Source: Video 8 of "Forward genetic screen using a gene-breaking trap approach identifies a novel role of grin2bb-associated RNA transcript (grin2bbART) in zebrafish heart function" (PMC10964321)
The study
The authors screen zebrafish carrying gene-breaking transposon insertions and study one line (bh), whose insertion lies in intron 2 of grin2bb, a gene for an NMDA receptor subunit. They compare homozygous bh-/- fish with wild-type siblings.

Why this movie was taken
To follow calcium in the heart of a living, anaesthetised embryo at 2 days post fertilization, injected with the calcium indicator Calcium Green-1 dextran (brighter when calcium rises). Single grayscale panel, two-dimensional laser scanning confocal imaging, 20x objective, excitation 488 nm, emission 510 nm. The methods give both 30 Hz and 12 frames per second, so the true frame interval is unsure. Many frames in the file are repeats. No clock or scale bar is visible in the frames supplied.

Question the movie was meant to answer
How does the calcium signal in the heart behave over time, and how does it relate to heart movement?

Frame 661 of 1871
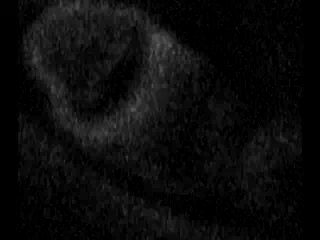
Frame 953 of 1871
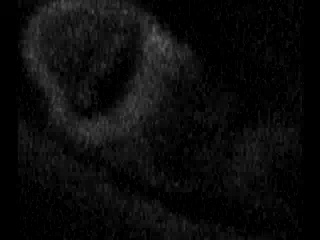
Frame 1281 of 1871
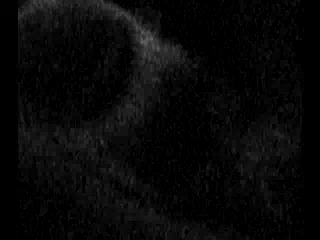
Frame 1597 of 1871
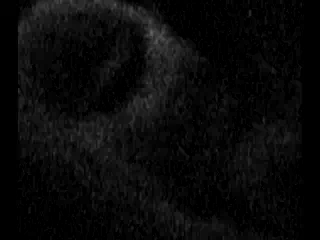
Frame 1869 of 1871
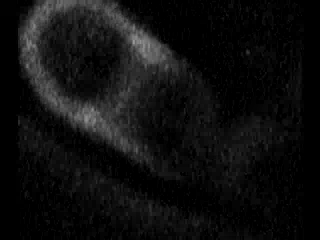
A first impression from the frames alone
Rhythm resumes at once at a faster rate, with no visible warm-up, then eases slightly. Seen: kymograph bands after 1589 are immediately closer together, about 16 file frames against about 22 before the pause. The chamber is already in its next contraction around frame 1602. Spacing widens slightly toward the end. Known: automatic pacemakers often speed up gradually after suppression. Inference: an abrupt fast restart suggests release from an active inhibition, a stress or adrenergic rebound, or a different focus taking over. The similar junction-first brightening (frames 1602 and 1762) gives no sign of a new activation route.

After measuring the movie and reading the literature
One mutant heart restarts faster after stopping
In one recording of one two-day-old zebrafish embryo, almost certainly a bigheart mutant, the heart stopped for about 17 beats' worth of time, restarted at full strength about 40% faster than before, then slowed part of the way back.

What decides the cause has not been tested: there is no autonomic blocker, no voltage map, no second pause in this movie and no wild-type comparison. The count is 1 of 1 pause in one embryo, and 2 of 3 if the paper's published traces are added. The one that disagrees is the ECG in Fig 2B, about 0.87 s between beats before a pause and 1.07 s after.

Within that limit the observation holds. Before the silence the calcium signal peaks every 22.4 file frames (53 intervals, SD 3.3); afterwards every 16.5 (16 intervals, SD 1.3). No run of 16 intervals before the pause averaged below 21.5, although single intervals were as short as 14.5. The silence lasts 384 frames, about 17 former cycles. The restart is immediate: the first peak is full size and the first six intervals average 15.7. The last six average 17.8, so the rhythm eases, but the recording ends while it is still about 1.2 times faster than before.

Timing was the obvious worry. Video 9 films the microscope software playing this same recording with its trace on its own axis. Its beat intervals match ours one for one (r=0.90; at most 0.24 at other alignments), and the crowding after the pause is plain. Noise in the pause is fresh in every sampled frame. I could not read the axis numbers, so I give no beats per minute.

The first reader suggested release from inhibition, stress, or a new focus. Neural release is not favoured, because teleost vagal control is generally thought to appear near hatching (abstract). Beats after the restart look much like earlier ones, but one of eight frames matched slightly below the earlier range and the pacemaker is not resolved, so a new focus stays possible. I lean, at about 40%, to an intrinsic reset in which rest relieves whatever slows the pacemaker. Fig 8G fits: it slows, pauses and restarts fast, but offers two intervals after the pause and has an unexplained level step. Against it, this movie shows no significant slowing before its pause, and shorter gaps were not followed by fast runs.

The paper reports and plots pauses, but the passages I read do not discuss the rate after them. DataSheet3 and the tables were not opened. Pauses are known in other zebrafish mutants, and adult hearts speed up after nerve stimulation ends. What remains new is one well-measured example.

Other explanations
1. A different or faster focus takes over, about 20%. For: faster, apparently more regular rhythm; one restart frame (1617) matches earlier beats slightly worse than the pre-pause minimum. Against: same junction bright first and most frames match. The inflow pacemaker is not resolved and one sampled frame covers the upstroke, so a shift of origin cannot be excluded.
2. Slow change of state unrelated to the pause (temperature, light, anaesthetic), about 20%. For: one embryo, one pause. Against: no rate rise over the 53 earlier intervals.
3. Release from neural inhibition or an adrenergic rebound (the first reader's main idea), about 15%. For: abrupt stop and restart; in adult zebrafish tachycardia follows vagal stimulation (PMC8919049). Against: teleost vagal control is generally accepted to arise near hatching (abstract of PMC13200724) and this embryo was 2 dpf and anaesthetised. No atropine or beta-blocker test exists here.
4. Playback, splice or acquisition-speed artefact, under 5%. Against: hand-read Video 9 intervals match this movie beat for beat at the right alignment (r=0.90; other shifts at most 0.24), its pause is about 16.7 former cycles and its later peaks are closer, about 38 against 50 zoomed pixels. Residual doubt: axis labels are unreadable.

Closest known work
Nearest opened: PMC7785991, zebrafish mcu mutants (a calcium-handling gene) with sinus arrest. Same: long pauses in a zebrafish rhythm mutant. Differs: adult ECG, and the passages read do not give rate after a pause. Opened: PMC8919049, adult zebrafish show tachycardia after vagal stimulation ends. Same: faster after inhibition. Differs: adult, nerve-driven, imposed. Opened: PMC10964321 (source), same mutant pauses; post-pause rate not described in the passages read.
Openings only: PMC9642998 and PMC7219707 (zebrafish sick sinus, sinus arrest); PMC8198068 (sodium and pacing, model); PMC3836769 (atrial NCX1 knockout); PMC1555628 (heart rate turbulence, brief acceleration then slowing after a premature beat); PMC11604727 (Luciani group beating); PMC13200724 (onset of vagal control).
Left as new: one measured instance of an abrupt, faster, then easing restart after a spontaneous pause in a living 2 dpf heart. My searches were limited to open papers.

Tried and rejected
Repeated or looped frames in the pause: rejected. Variable playback speed: rejected by the Video 9 match. Acceleration already under way before the pause: rejected. Any long interval causing a fast run: not seen after three 30-33-frame intervals. Run-down before the pause in this movie: not significant. Lag-1 correlation of intervals: none (r=0.05), although one early beat (14.5) was followed by a long interval (29.9). Reading seconds from Video 9: failed. Other pauses in Videos 1-7: no complete multi-cycle pause seen, but Videos 1 and 7 are dominated by drift, so a weak negative.

